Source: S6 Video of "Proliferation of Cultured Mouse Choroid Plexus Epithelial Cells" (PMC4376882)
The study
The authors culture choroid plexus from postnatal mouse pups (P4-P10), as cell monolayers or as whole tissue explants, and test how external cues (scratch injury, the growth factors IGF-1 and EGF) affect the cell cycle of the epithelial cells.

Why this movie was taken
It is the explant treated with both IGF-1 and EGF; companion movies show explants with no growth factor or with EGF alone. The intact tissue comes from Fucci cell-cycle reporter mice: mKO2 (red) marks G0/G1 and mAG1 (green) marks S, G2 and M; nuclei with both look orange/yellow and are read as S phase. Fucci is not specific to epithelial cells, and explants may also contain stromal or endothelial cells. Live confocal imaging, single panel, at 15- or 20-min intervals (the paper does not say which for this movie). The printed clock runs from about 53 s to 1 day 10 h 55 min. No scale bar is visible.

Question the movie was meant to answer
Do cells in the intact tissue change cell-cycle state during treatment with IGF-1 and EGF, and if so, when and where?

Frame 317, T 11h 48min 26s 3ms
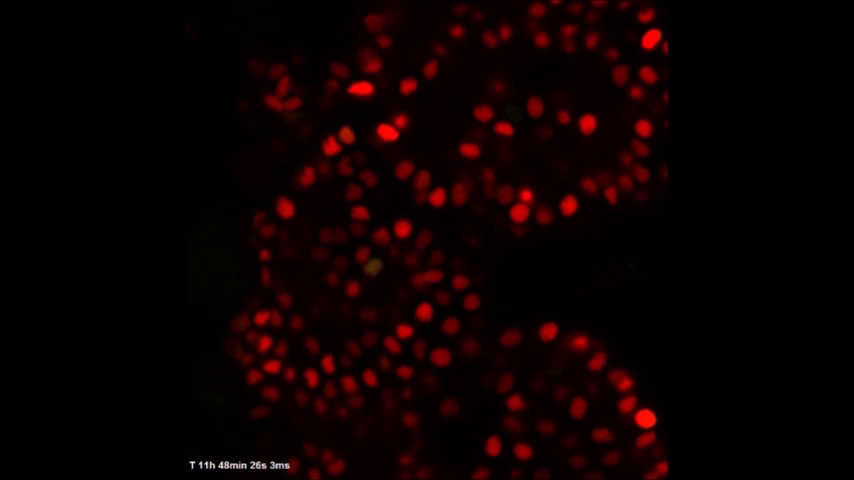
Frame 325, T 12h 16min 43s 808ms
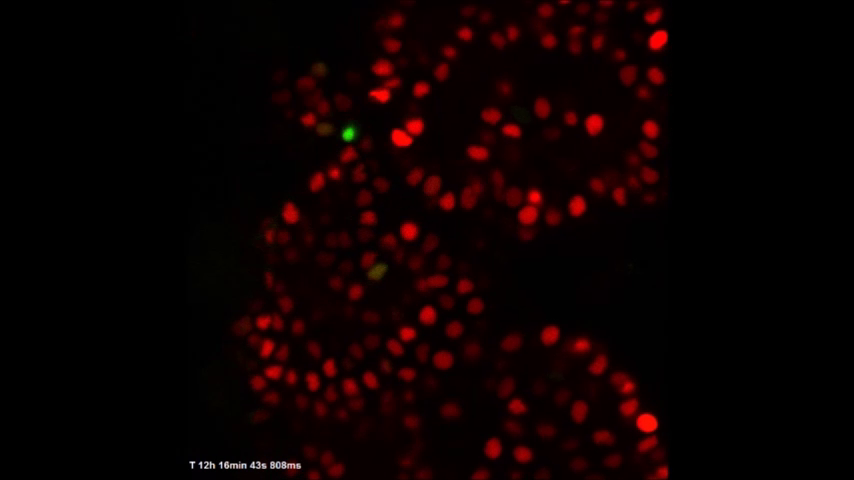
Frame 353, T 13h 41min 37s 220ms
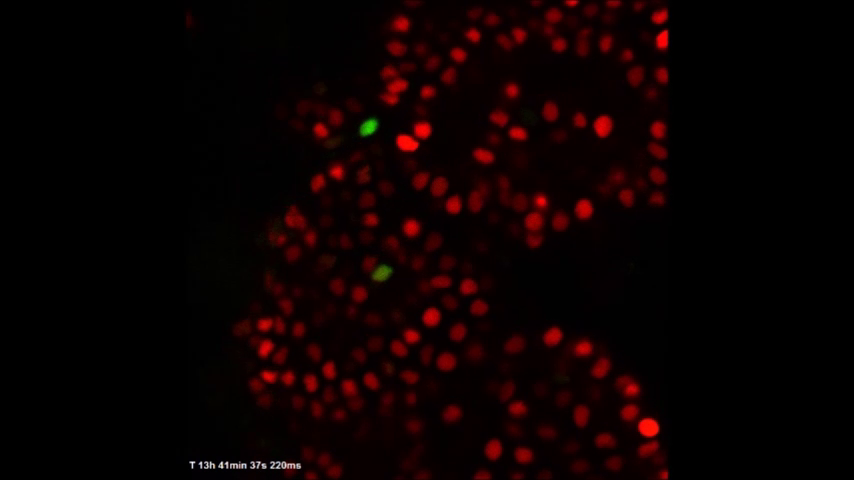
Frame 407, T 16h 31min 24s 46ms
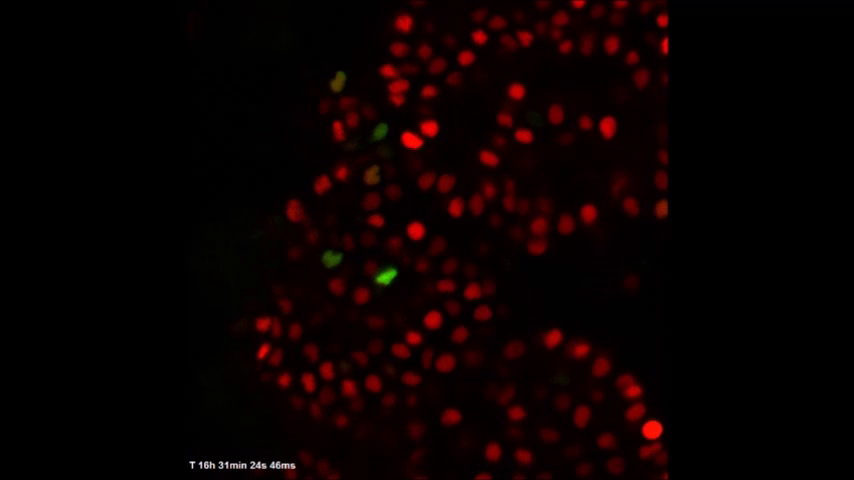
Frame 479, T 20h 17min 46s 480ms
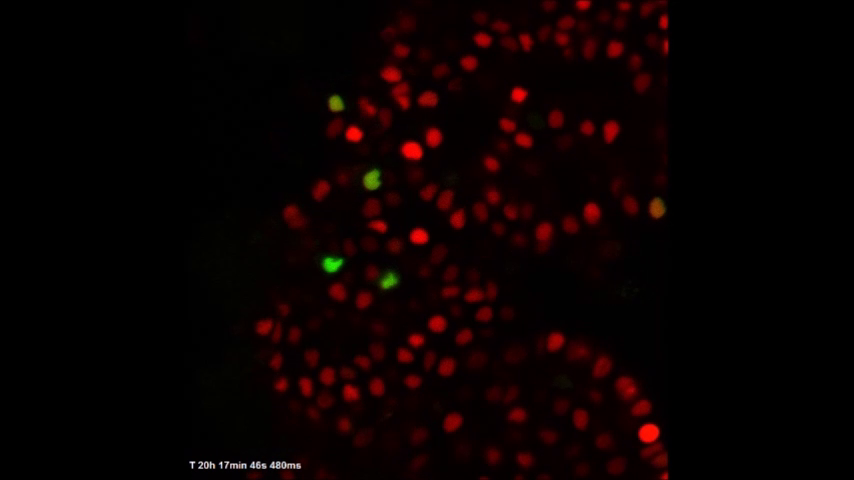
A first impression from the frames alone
Cells gain geminin reporter, then lose it while keeping mKO2, with no division seen. Seen: three nuclei followed in place gain mAG1 over hours, then lose most of it while mKO2 holds. The marginal nucleus peaks at about 20-22 h and is mKO2-only by about 27 h. The first responder declines from about 19 to 28 h, and the upper-tissue nucleus falls by about 31-32 h. Known: mAG1-geminin is removed by APC/C, usually at mitotic exit, and some cells reactivate APC/C-Cdh1 from G2 under DNA damage or p53/p21 signalling. Focus drift should dim both reporters in a nucleus. Inference: mitogens may push quiescent plexus cells across APC/C-Cdh1 shut-off without committing them, so they abort G1/S or leave G2 undivided, possibly as 4N or polyploid cells. A missed division or overlapping nuclei at different depths remains possible.

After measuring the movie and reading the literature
Plexus cells start dividing, then back out
In one growth-factor-treated piece of choroid plexus, two closely tracked nuclei (and probably a third) out of 16 that switched on a 'preparing to divide' reporter lost it again within hours while staying visible as one nucleus with the 'resting' reporter on, which suggests that they backed out rather than divided.

Choroid plexus epithelium seldom divides, and the paper uses mAG1 to show that IGF-1 plus EGF pushes it into the cycle. The question was whether some nuclei gain mAG1 and then lose it without dividing.

What could not be tested comes first. There is no DNA content, EdU, p21 or z-stack for these cells, and none of 16 green tracks in this explant showed a traceable division, so I cannot show that a division would be seen. The reversal is counted in one explant only.

In two of 16 tracks it is well supported. The marginal nucleus roughly doubles its mAG1 between 17.5 and 20.8 h and loses it by 26 h, while integrated mKO2 stays near 16,000-19,000 and one nucleus is visible throughout. The upper nucleus peaks at 27-28 h and is mAG1-negative by 31.6 h with mKO2 unchanged across the loss. A third, in the lower frond, looks alike but was tested less. The first responder is weak: its mKO2 sags by about a third and it drifts in depth.

Simple artefacts do not fit the first two. Green and red share one outline with a steady registration offset, and green does not blur as it fades. Other nuclei stay green or brighten meanwhile. Two more tracks lose both colours together, as focus loss would give.

In the treated monolayer, mKO2 falls to near zero as mAG1 rises in 4 of 6 measurable cells; two keep red. None of 11 monolayer tracks turned red again, but most were still green at the end. The mitotic-looking S5 cell rounds up and vanishes without daughters followed. One S3 cell faded over 1.7 h with no split and no red return, so slow loss alone proves nothing. The untreated explant gave no green track; EGF alone was not scorable where inspected.

The best reading is APC/C off for hours, then on again without mitosis. Whether before replication, or in G2 leaving a 4N nucleus, is open. Persistent mKO2 favours the early option only mildly, since non-reverting green nuclei keep it too. Light damage and explant stress are untested triggers.

The paper reports mAG1 loss in one arrowed cell and reads it as division. I could not follow that cell to two daughters, though the figure may come from another export. EdU supports S phase, not division.

Green-to-red conversion without mitosis is established in drug-treated cells, and entry without division in injured kidney. What is left as new is the setting. It cautions against counting every mAG1-positive explant cell as dividing.

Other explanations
1) G2 exit or one round of endoreplication (4N). For: exact precedent in Fucci2 NMuMG cells (PMC3277280); mAG1 lasts hours. Against, weakly: mKO2 not cleared, no enlargement (marginal area 184 px at 17.5 h, 157 px at 26.0 h). About 0.35.
2) Missed division, one daughter leaving the plane. For: single plane, 28-min sampling, no explant division to calibrate on, and slow loss does not exclude it (S3 faded over about 1.7 h). The S5 cell that rounds with diffuse mAG1 then vanishes with no daughters followed, so it is mitotic-looking, not proven. Against: intact nucleus through several consecutive time points, integrated mKO2 not halved across the loss. About 0.12 for the two tested nuclei, 0.3 for the other two.
3) Overlap of green and red nuclei in depth. Against: steady colour offset and matched area in the two tested nuclei. About 0.05 there; not excluded for the third, which shows a green crescent at 28.8-29.3 h.
4) Bleaching or focus alone. Against: mKO2 stable in the same mask and other nuclei stay green. About 0.03. It probably explains tracks 9 and 12.
5) Photodamage or explant stress as the trigger: untested, compatible with all the above except 3 and 4.

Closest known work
Nearest, PMC3277280 (opened, passages): etoposide-treated Fucci2 NMuMG cells go green to red without division and become tetraploid. Same: geminin reporter lost without mitosis. Different: drug, cell line, DNA content measured, large red nuclei. Left as new: only the setting, mitogen-treated choroid plexus explant, in 2 of 16 tracks.
PMC5890293 (opened, passages): injured kidney tubule cells enter the cycle without dividing and become polyploid; flow cytometry and ploidy rather than tracking.
PMC9081338 (opened, passages, mostly introduction and methods): Fucci cardiomyocytes, G2 arrest in endoreplicating cells.
PMC7213986 (opened, passages): stress returns MCF10A cells to quiescence until APC/C-Cdh1 inactivation at S onset; cites Cappell 2016 (not opened).
PMC5418196 (abstract only): p21 and APC/C-Cdh1 in exit from G2 after damage.
PMC3774768 (abstract only): high and low mKO2-Cdt1 populations match G0 and cycling G1 cells in Fucci mice.
Choroid plexus searches showed no such report; only two were made.

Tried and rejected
Overlap, bleaching and focus loss tested and rejected for the marginal and upper nuclei only. Speed of mAG1 loss as proof against mitosis: rejected, S3 cell fades slowly. Persistent mKO2 as a mark of abortion: rejected, non-reverting green nuclei keep it. Nuclear area as ploidy evidence: too weak; the marginal nucleus shrinks to about 113 px by 34.9 h. In a check the linked track of the marginal nucleus gave mKO2 131 to 102 across the loss; re-centred tracking gave 129-144 and flat integrated values, so the drop looks like linking error. Green-into-red bleed was not settled (monolayer about 5-10% or less; dim explant cytoplasm up to about 0.2), so mKO2 under bright mAG1 (tracks 2, 5, 6) is unsafe. The mAG1 spread outside two nuclei was not pursued.

